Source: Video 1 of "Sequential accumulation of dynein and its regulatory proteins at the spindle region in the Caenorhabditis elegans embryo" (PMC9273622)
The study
The authors film fluorescently tagged dynein and dynein regulators in living early embryos and measure where, when and how much of each protein is present in the nuclear and spindle region around nuclear envelope breakdown (NEBD).

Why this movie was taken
It is the basic description of the first mitosis in untreated embryos. Five embryos are shown, each as a pair of images. The left image of a pair is the labelled protein, tagged at its own gene: DHC-1 (dynein heavy chain, GFP), DNC-1 (dynactin p150), LIS-1, NUD-2 (NDEL1 homologue) and LIN-5 (NuMA homologue), the last four with mNeonGreen. The right image is most likely mCherry::HIS-58 histone, which marks chromosomes and, before NEBD, free histone in the nuclei. Single-plane spinning-disk confocal images; the methods give 10 s intervals, so 120 frames would be about 20 min. Played at 100 times real time. No clock is printed; whether the embryos are time-aligned is not stated. Scale bars 10 µm.

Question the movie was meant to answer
How is each protein distributed between the cytoplasm and the nuclear or spindle region through the first mitosis, and do the five proteins differ?

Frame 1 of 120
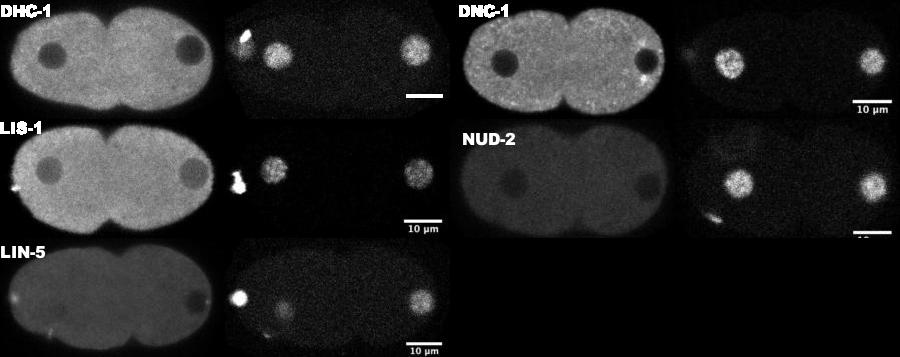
Each embryo is a one-cell *C. elegans* zygote carrying two pronuclei, the maternal one toward the anterior, where polar body chromatin shines in several embryos, and the sperm-derived one near the posterior cortex. The sperm also brings the centrosomes. Dynein, a minus-end-directed microtubule motor, works with dynactin (DNC-1), LIS-1 and NUD-2; from other work, it draws the pronuclei together, centres them and helps build the spindle, while LIN-5 anchors it at the cortex to pull on astral microtubules. The nuclear envelope normally keeps large cytoplasmic complexes out, so the experiment asks what each protein does when that barrier opens at NEBD.

All five zygotes are now before pronuclear meeting: the pronuclei lie far apart and the actomyosin cortex is pinched at mid-length by the pseudocleavage furrow, a transient ingression rather than cytokinesis. Histone fills round pronuclei with a grainy texture, so the envelopes are intact and chromosomes are not yet compact. DHC-1 and DNC-1 are clearly excluded from these nuclei, and NUD-2 is also lower there. LIS-1 is excluded less sharply, suggesting some nuclear pool. LIN-5 is low in the sperm pronucleus; its maternal pronucleus is probably partly out of focus, as its histone is faint too. DNC-1 spots flanking the sperm pronucleus are probably the separating centrosomes.

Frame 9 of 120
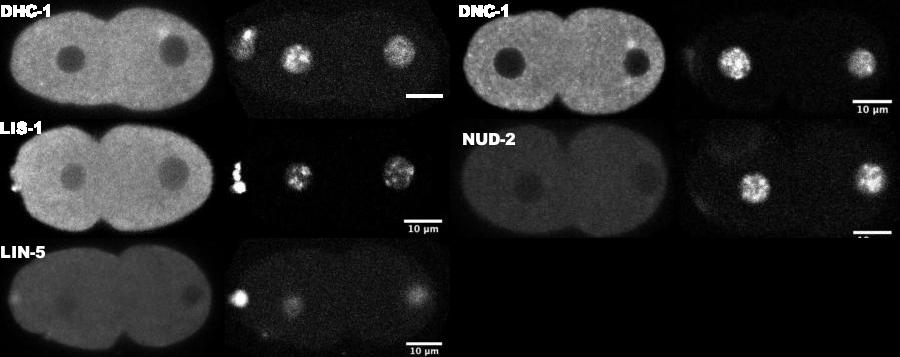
The pronuclei have started to migrate toward each other while their chromatin condenses: the zygotes are in prophase, with envelopes still closed. Over about 80 s, if frames are 10 s apart, both pronuclei in the DHC-1 and LIS-1 embryos move inward by roughly 4 to 6 µm. In the NUD-2 embryo mainly the maternal one advances, and the DNC-1 and LIN-5 pairs move less, so the embryos are not in step. From other work, the pull of the sperm asters on the maternal pronucleus is negligible during this slow phase and matters only once the two come closer (PMC5838244), so this early drift need not be dynein hauling the nucleus. No DHC-1 rim shows on the maternal envelope either.

Histone resolves from fine grain into coarse clumps, most clearly in the LIS-1 embryo, as chromosomes compact. The DHC-1 embryo's pseudocleavage furrow is also relaxing. DHC-1 now has a focus beside the sperm pronucleus, probably at a centrosome, as for DNC-1, and a small LIN-5 focus appears beside its sperm pronucleus before slipping out of plane. Exclusion of DHC-1, DNC-1 and LIS-1 is unchanged, so condensation begins without admitting them. NUD-2 may be the exception: in the last 20 to 30 s its sperm pronucleus starts to lose its dark contrast.

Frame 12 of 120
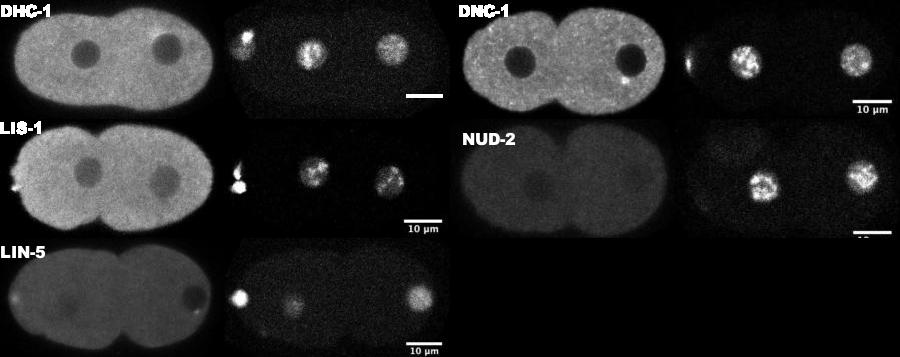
The maternal pronuclei have sped up. In the DHC-1 and LIS-1 embryos they cover about 4 µm in roughly 30 s (if frames are 10 s apart), about twice their earlier average rate, while the sperm pronuclei come to meet them by about 2 to 3 µm. Acceleration like this fits a maternal envelope coming within reach of more centrosomal microtubules, giving dynein more tracks toward their minus ends. The DNC-1 and NUD-2 pairs approach more slowly. The LIN-5 pair barely moves, so that zygote is probably the youngest.

NUD-2 is entering both of its pronuclei while they migrate, the sperm one ahead: there it reaches about 80% of the cytoplasmic level, and about 70% in the maternal one, from under 60% at the start of the movie. Round, bright histone outlines suggest closed envelopes, so import or retention inside is likelier than leakage. In the same embryo, maternal chromatin becomes a peripheral ring in this optical section.

DHC-1, DNC-1 and LIS-1 remain excluded, and LIN-5 exclusion looks sharper mainly because its sperm pronucleus comes back into focus, together with the LIN-5 focus beside it. DNC-1 foci again lie on opposite sides of its sperm pronucleus, supporting a separated centrosome pair; such foci drift in and out of the plane, so changes in their brightness mean little.

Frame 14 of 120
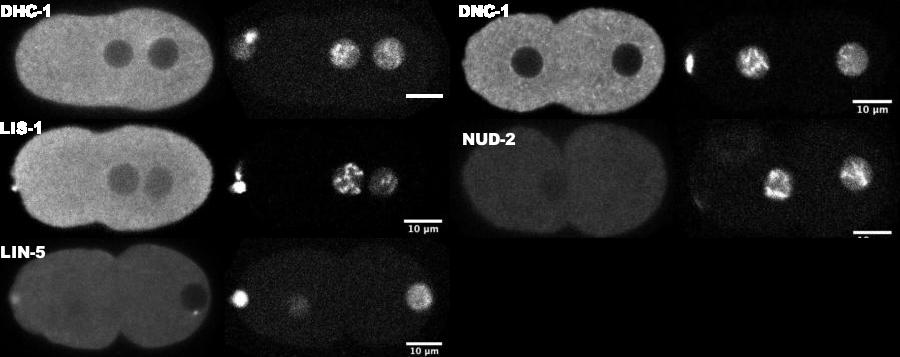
The maternal pronuclei have entered the fast, final phase of migration. In the DHC-1 embryo the maternal pronucleus travels about 9 µm in roughly 20 s if frames are evenly spaced. The LIS-1 one covers a similar distance, mostly in the second half, and ends almost touching its partner. The sperm pronuclei shift only about 1 to 2 µm, so the meeting point lies in the posterior half. This asymmetry fits dynein hauling the maternal nucleus along microtubules toward the sperm centrosomes, although motor activity itself is not visible. NUD-2's maternal pronucleus is now accelerating too, while the DNC-1 and LIN-5 pairs remain far apart.

The LIS-1 embryo's pseudocleavage furrow relaxes as its maternal pronucleus passes mid-length. Its maternal histone now forms thick, cord-like segments, showing further condensation. The NUD-2 chromatin ring has given way to irregular clumps, so the ring was probably just one optical section. DHC-1, DNC-1 and LIS-1 remain lower inside the nuclei, so the envelopes still hold as the pronuclei approach. NUD-2 keeps rising behind the same kind of barrier: its sperm pronucleus has nearly matched the cytoplasm, while its maternal one is still darker.

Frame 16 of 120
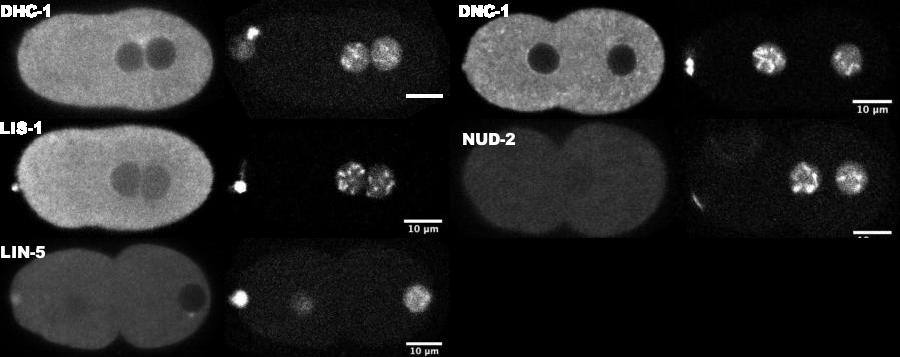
The pronuclei have now met in the DHC-1 and LIS-1 embryos, about two-thirds of the way toward the posterior pole, so migration there gives way to a paired state. The DHC-1 maternal pronucleus slows as it closes the last 3 µm or so, while the LIS-1 pair shifts only about 1 µm. A DHC-1 focus lies at the edge of the junction, probably a centrosome, where dynein could keep gathering both nuclei.

The NUD-2 maternal pronucleus is in its fast phase, covering about 7 µm in roughly 20 s if frames are evenly spaced. DNC-1's has just accelerated, with most of its 4 µm advance in the second half, while LIN-5's moves only about 1 µm. The same slow-then-fast pattern thus recurs in embryos of different ages.

The DNC-1 sperm chromatin begins to show clumps but remains more diffuse than its maternal partner. Both unbroken round outlines and continued DHC-1, DNC-1 and LIS-1 exclusion show that contact itself does not open the envelopes. NUD-2, by contrast, has now edged above the cytoplasmic level in its sperm pronucleus, before that pair has even touched, so its entry does not depend on pronuclear contact.

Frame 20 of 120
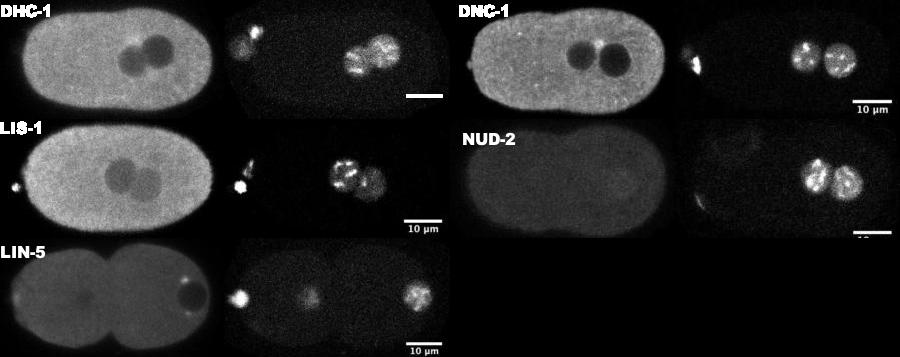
Migration is finishing in two more zygotes, and the paired nuclei are starting to centre in another. The DNC-1 maternal pronucleus goes through its fast phase, closing about 11 to 12 µm of separation in roughly 30 s (if frames are evenly spaced), then stops almost against its partner. A DNC-1 focus sits in the cleft between them, probably a centrosome, where microtubule minus ends would gather both nuclei. The NUD-2 pair instead slows gradually into contact. In the LIS-1 embryo the pair shifts anteriorly by about 2 to 3 µm relative to the cell and tilts, suggesting early centration and perhaps rotation.

The LIN-5 embryo remains youngest: its pseudocleavage furrow deepens while the LIS-1 and NUD-2 furrows have largely relaxed. LIN-5 foci now flank the sperm pronucleus, strengthening the case for a centrosome pair, and its chromatin becomes clumpier.

DHC-1, DNC-1, LIS-1 and LIN-5 remain excluded. NUD-2 has instead gone from exclusion to enrichment while the envelopes look intact: it stands at about 1.2 times the cytoplasm in the sperm pronucleus, and the maternal one, still darker at the start of this interval, has just passed the cytoplasmic level.

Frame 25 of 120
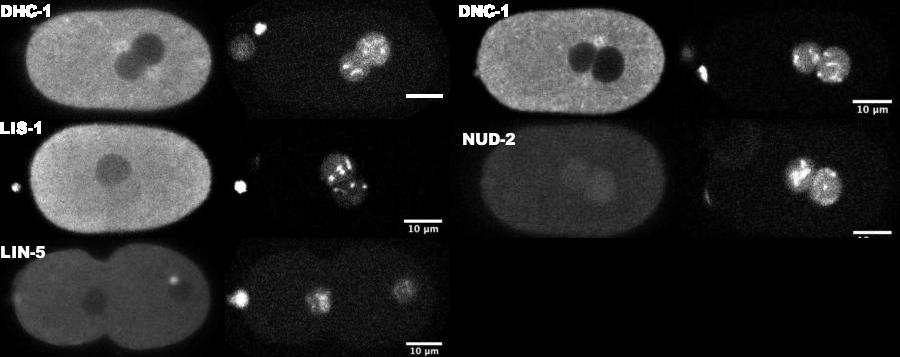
NUD-2 enrichment is now clear in both pronuclei before NEBD, at about 1.5 times the cytoplasm in the sperm pronucleus and 1.3 in the maternal one, although histone kept both in focus throughout. Round histone outlines suggest intact envelopes, so NUD-2 is probably imported or retained inside, unlike DHC-1 and DNC-1, which stay out.

Paired pronuclei are also centring. The NUD-2 pair moves anteriorly by roughly 4 to 6 µm, toward mid-cell. In the LIS-1 and DHC-1 embryos, the sperm pronucleus swings forward, turning the pair more crosswise; with centrosomes in the cleft, this would align the future spindle with the long axis. A DHC-1 focus now sits on the cleft's anterior side, as expected. DNC-1's pronuclei come into contact.

The LIS-1 sperm pronucleus is probably beginning to open. LIS-1 inside it climbs from about two-thirds to 85% of the cytoplasmic level while its free histone falls by roughly a third, yet its condensed chromosomes stay sharp, so defocus is an unlikely cause. The maternal pronucleus, pressed against it, stays dark and keeps its free histone.

In the LIN-5 embryo, the sperm pronucleus leaves the posterior cortex with its LIN-5 focus, moving nearly 4 µm while the maternal one advances about 2 µm.

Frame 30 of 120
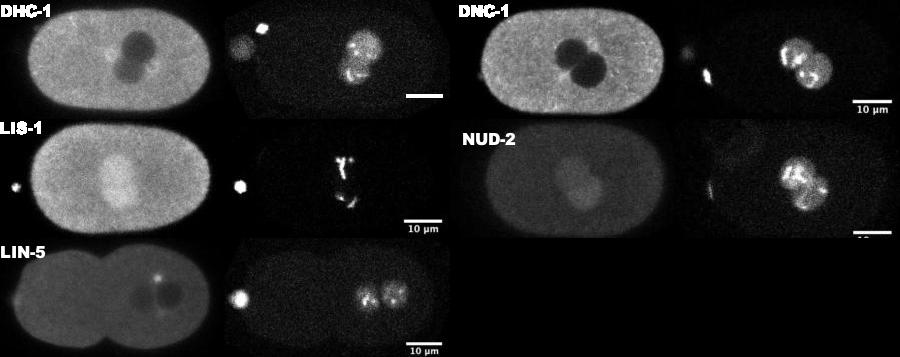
The LIS-1 zygote passes through NEBD, and LIS-1 becomes concentrated in the former nuclear space. The sperm pronucleus goes first, reaching the cytoplasmic level while the maternal one is still dark; the maternal one starts to fill only then and follows about 15 to 30 s behind, if frames are 10 s apart. In each, free histone leaves over much the same period as LIS-1 enters, leaving compact chromosomes. LIS-1 ends about 1.3 times above the cytoplasm, so simple equilibration is not enough, but binding need not be the reason: inert 150 kDa dextran, filmed in the same study, reaches a similar level after NEBD, probably because organelles are scarce in that space and leave more accessible volume.

DHC-1 and DNC-1 stay out of their still-intact pronuclei, while NUD-2 rises further inside, to about 1.5 to 1.8 times the cytoplasm; free histone in its sperm pronucleus begins to dim at the end. The DNC-1 pair turns more crosswise, with foci on opposite sides of the cleft, as expected for centrosomes approaching the long axis.

LIN-5's maternal pronucleus finally runs, covering about 9 µm in 20 s to near contact, with the pseudocleavage furrow still visible. LIN-5 remains excluded.

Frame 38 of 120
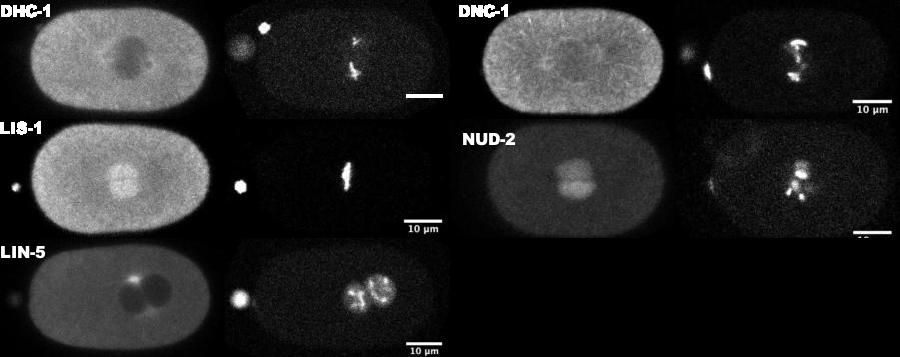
The nuclear barrier is failing in three more zygotes, and the proteins respond differently. Free histone leaves the sperm pronucleus before the maternal one in the DHC-1, DNC-1 and NUD-2 embryos, by roughly 10 to 30 s (if frames are 10 s apart), repeating the order of the LIS-1 embryo. This fits other work in which nuclear pores are dismantled first near the centrosomes (PMC10355831), which the sperm brings in. In the DHC-1 and DNC-1 embryos this loss comes before entry of the labelled protein. DNC-1 is still excluded as it begins, then rises from about a third to three-quarters of the cytoplasmic level within about 30 s. DHC-1 rises only partly, from 0.4 to about two-thirds. This fits a barrier that leaks small proteins before large complexes, although different embryos cannot be ordered precisely.

NUD-2 climbs to more than twice the cytoplasm as its free histone drops, first in the sperm half, so nuclear import alone no longer explains it; binding inside is likely.

LIS-1 remains concentrated while its two chromosome groups merge and align into a metaphase plate. A dark seam crosses the compacting LIS-1 region, probably remnant pronuclear membrane.

LIN-5's furrow disappears, and its joined pronuclei move anteriorly by about 3 µm with LIN-5 foci at the cleft. LIN-5 stays excluded as chromatin condenses.

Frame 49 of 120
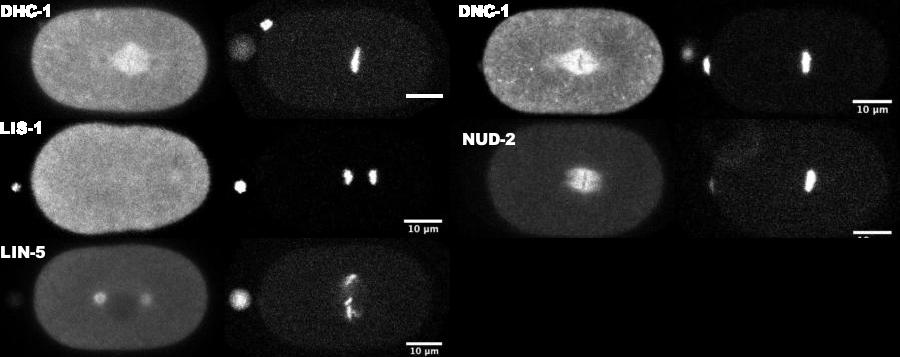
DHC-1 and DNC-1 now concentrate in the forming spindle rather than merely equilibrating with cytoplasm. DNC-1 overshoots first, while its chromosomes are still gathering, and reaches about twice the cytoplasmic level; DHC-1 passes through parity and reaches about 1.5 times as its plate forms. NUD-2 climbs far higher, to about five times on the displayed scale. DNC-1 and NUD-2 narrow into a spindle shape with a darker line at the metaphase plate, so they probably associate with spindle microtubules or the surrounding matrix rather than with bulk chromatin. Microtubules cannot be the whole reason, because DHC-1, LIS-1 and NUD-2 still accumulate around chromosomes in the study's nocodazole-treated embryos. A seam between NUD-2's two nuclear halves fades as the chromosomes unite, supporting remnant membrane between the pronuclei.

The LIS-1 zygote enters anaphase. LIS-1 enrichment starts falling around chromatid separation and is nearly gone within about 40 to 50 s, if frames are 10 s apart, suggesting cell-cycle-dependent release. Chromatids reach about 7 µm apart. Mostly the posterior set moves, consistent with stronger posterior cortical pulling, known from other work.

LIN-5's centrosomes swing onto the long axis as its free histone disperses. LIN-5 then begins to enter, again sperm side first: that half reaches the cytoplasmic level while the maternal half is still darker.

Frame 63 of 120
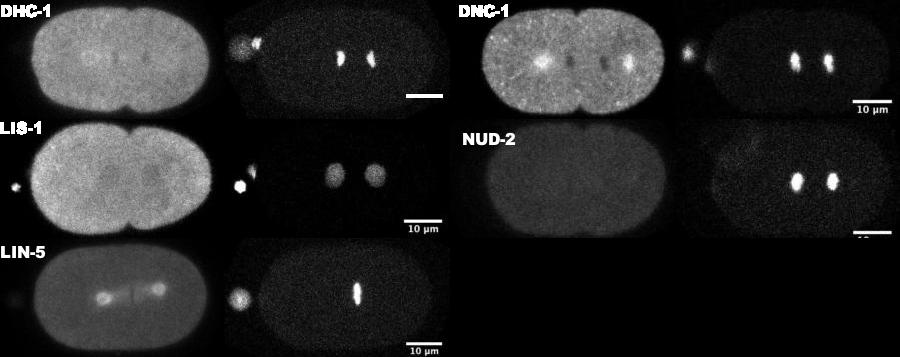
Anaphase releases dynein and its regulators from the spindle, as LIS-1 suggested. Sister chromatids separate in the DNC-1 and NUD-2 zygotes, then in DHC-1. At first the spindle signal persists; NUD-2 then drops between the chromatids from about four times the cytoplasmic level to 1.4 within a minute of onset (if frames are 10 s apart) and is almost level with it by two, and DHC-1 follows. DNC-1 instead leaves the midzone but stays at the poles, so its centrosomal pool is retained; its posterior pole probably flickers because the spindle rocks through focus. Dark patches at the chromatids show DNC-1 and DHC-1 are not on chromatin.

A cytokinetic furrow ingresses first in the LIS-1 zygote and later starts between the chromatid sets of the other three. The LIS-1 zygote then enters telophase: its histone spreads into round, dim nuclei that again look darker for LIS-1, so the reforming envelope probably restores exclusion.

LIN-5 fills the remaining half of the nuclear region within about 20 s, then marks poles and spindle while chromosomes align. As the spindle compacts, its poles draw in from about 13 to 10 µm apart, then move out again to about 13 µm, mainly by posterior pole movement, while the axis tilts, consistent with cortical pulling before chromatid separation.

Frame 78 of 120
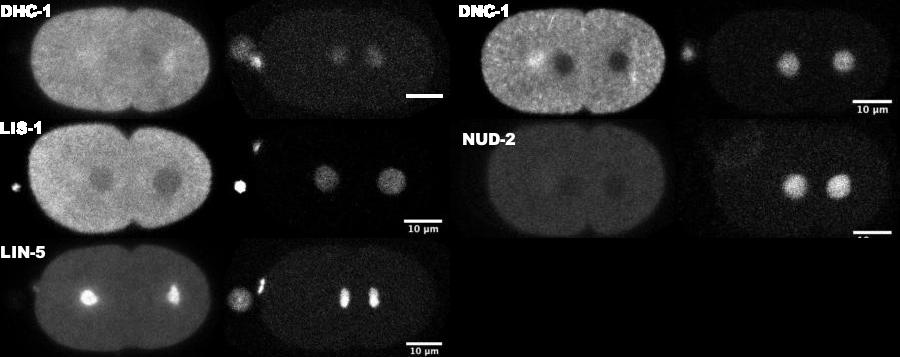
Four zygotes rebuild nuclei while the youngest goes through anaphase. In the DNC-1, DHC-1, NUD-2 and LIS-1 embryos, histone spreads from compact chromatids into rounder nuclei, and all four proteins become lower inside as these enlarge, consistent with resealed envelopes growing by import. NUD-2 is now excluded again, as it was in the earliest pronuclei and unlike its enrichment just before NEBD, so nuclear NUD-2 is probably controlled by cell-cycle stage rather than being the default.

In the LIN-5 zygote, chromatids split and reach about 8 µm apart. The poles separate to about 24 µm, mostly within the first minute or so after the split (if frames are 10 s apart), while the posterior pole swings sideways, fitting cortical pulling. LIN-5 leaves the spindle but its poles change from rings to brighter, compact foci, so it is retained there, as DNC-1 was.

DNC-1's posterior focus stretches into a bar across the long axis, probably because cortical forces pull the weakening centrosome apart. LIS-1's furrow deepens, and LIN-5's begins.

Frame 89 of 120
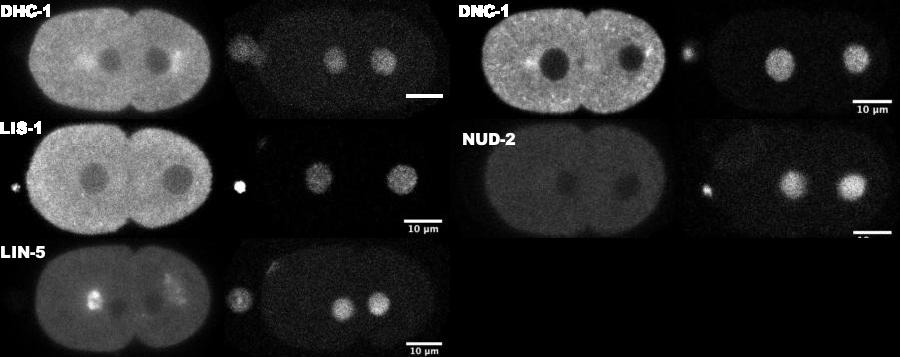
All five embryos now have closed nuclei, and each protein is excluded again; the youngest are in telophase, while the LIS-1 and DNC-1 nuclei, large and evenly grained, are probably already in interphase of the two-cell stage. In the LIN-5 zygote, the chromatids change from compact bars to rounded nuclei within about 50 s (if frames are 10 s apart), and LIN-5 goes dark inside as they round. NUD-2 and DHC-1 exclusion also becomes clearer as nuclei enlarge. DNC-1's anterior nucleus outgrows its posterior sister, reaching roughly 7 to 8 µm.

LIN-5 leaves its two centrosomes at different times. The posterior focus stretches into a slanted bar, then fragments and fades, while the anterior one stays compact, only becoming lobed at the end. This repeats DNC-1's bar and fits stronger posterior cortical pulling tearing apart weakening pericentriolar material, as known from other work (PMC5829501, PMC6684319).

The sister nuclei separate by about 4 to 6 µm more in the DNC-1, LIS-1 and NUD-2 embryos. DNC-1 and DHC-1 remain at the outer nuclear sides, so dynein probably draws nuclei toward centrosomes, although spindle elongation could contribute.

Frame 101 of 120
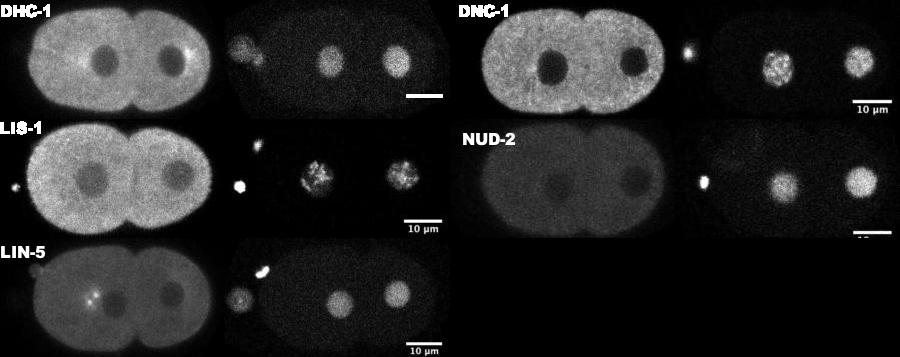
The oldest embryos are already entering their second mitosis, and the anterior daughter, AB, leads. In the LIS-1 embryo, AB's histone turns from even grain into bright cords, starting about 20 to 40 s into the interval (if frames are 10 s apart); the posterior daughter, P1, follows roughly a minute later. DNC-1's AB then condenses while P1 is only slightly grainy. This fits the known AB-first timing, attributed in other work to unequal cell-cycle regulators and to delayed DNA replication in P1 (PMC7859328). LIS-1 and DNC-1 stay excluded, so condensation again precedes envelope opening.

In the younger embryos, nuclei keep growing and separating, by about 5 to 6 µm in LIN-5 and DHC-1. LIN-5's anterior focus shrinks and resolves into small spots, probably separating daughter centrosomes with residual pericentriolar material, while its posterior remnant vanishes. DNC-1's anterior centrosomal signal fades too. NUD-2 stays at about 0.55 to 0.65 of the cytoplasmic level in both nuclei, slightly higher in AB, close to its level in the earliest pronuclei; with chromatin still uncondensed, it shows no sign of nuclear entry.

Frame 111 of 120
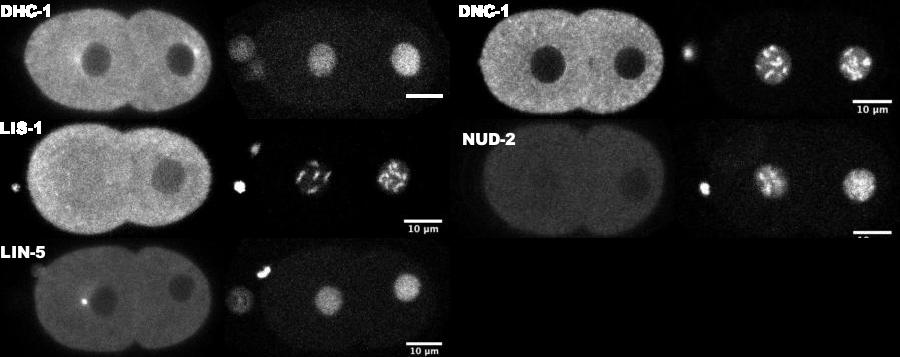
The second mitosis repeats the first in miniature, now with each daughter on its own clock. In the LIS-1 embryo, AB stays darker than its cytoplasm until about 20 s before the end (if frames are 10 s apart), then LIS-1 rises nearly to cytoplasmic level around compact chromosomes as free histone leaves, so AB's envelope is probably becoming permeable. P1, sharing the embryo but still excluding LIS-1, shows that this is decided within each cell. No LIS-1 enrichment above cytoplasm is seen yet.

NUD-2 rises in its AB nucleus from about 0.65 to 0.8 of the cytoplasmic level, starting as the chromatin clumps, while P1 remains dark and only slightly grainy. Since AB's histone stays bright and in focus, NUD-2 is probably entering in prophase through a closed envelope, as before the first NEBD. DNC-1's P1 now condenses behind AB, with both nuclei still excluding DNC-1.

The younger DHC-1 and LIN-5 nuclei remain uncondensed and keep separating. One of LIN-5's paired anterior spots vanishes, through loss or leaving the plane.

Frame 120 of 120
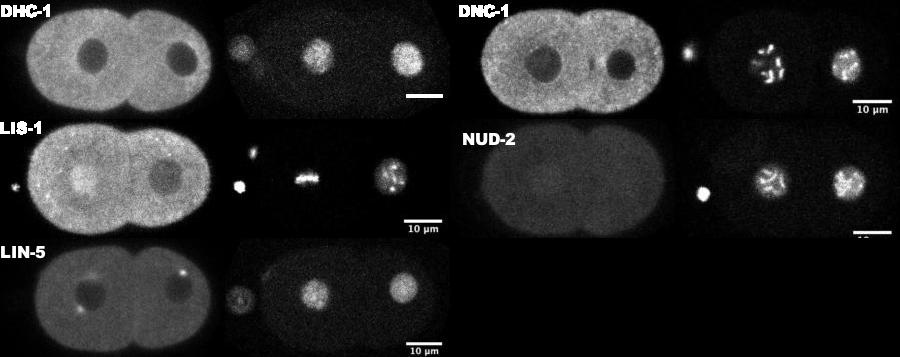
AB in the LIS-1 embryo now completes the repeat of the first mitosis. LIS-1 overshoots cytoplasmic level within about 20 s (if frames are 10 s apart), to about 1.3 times, as in the zygote, then chromosomes gather into a plate over roughly the next 40 s. The plate lies along the embryo's long axis, so AB's spindle is probably transverse, as known from other work (PMC7859328). P1 still excludes LIS-1 despite condensed chromosomes.

DNC-1's AB loses free histone in the last 30 to 40 s and only then begins to lose its dark contrast, supporting small-protein leakage before dynactin entry. P1 stays closed.

NUD-2 crosses from exclusion to enrichment in both daughters while their histone outlines stay round: AB passes the cytoplasmic level first, and P1, rising during its own condensation, passes it about 20 s later. Both end slightly above the cytoplasm, so prophase entry ahead of NEBD recurs in each cell on its own schedule.

LIN-5 foci now flank AB's nucleus, probably separated centrosomes, and one appears beside P1, through new accumulation or movement into focus. LIN-5 and DHC-1 remain excluded from these younger nuclei, although AB chromatin in the DHC-1 embryo starts to clump.

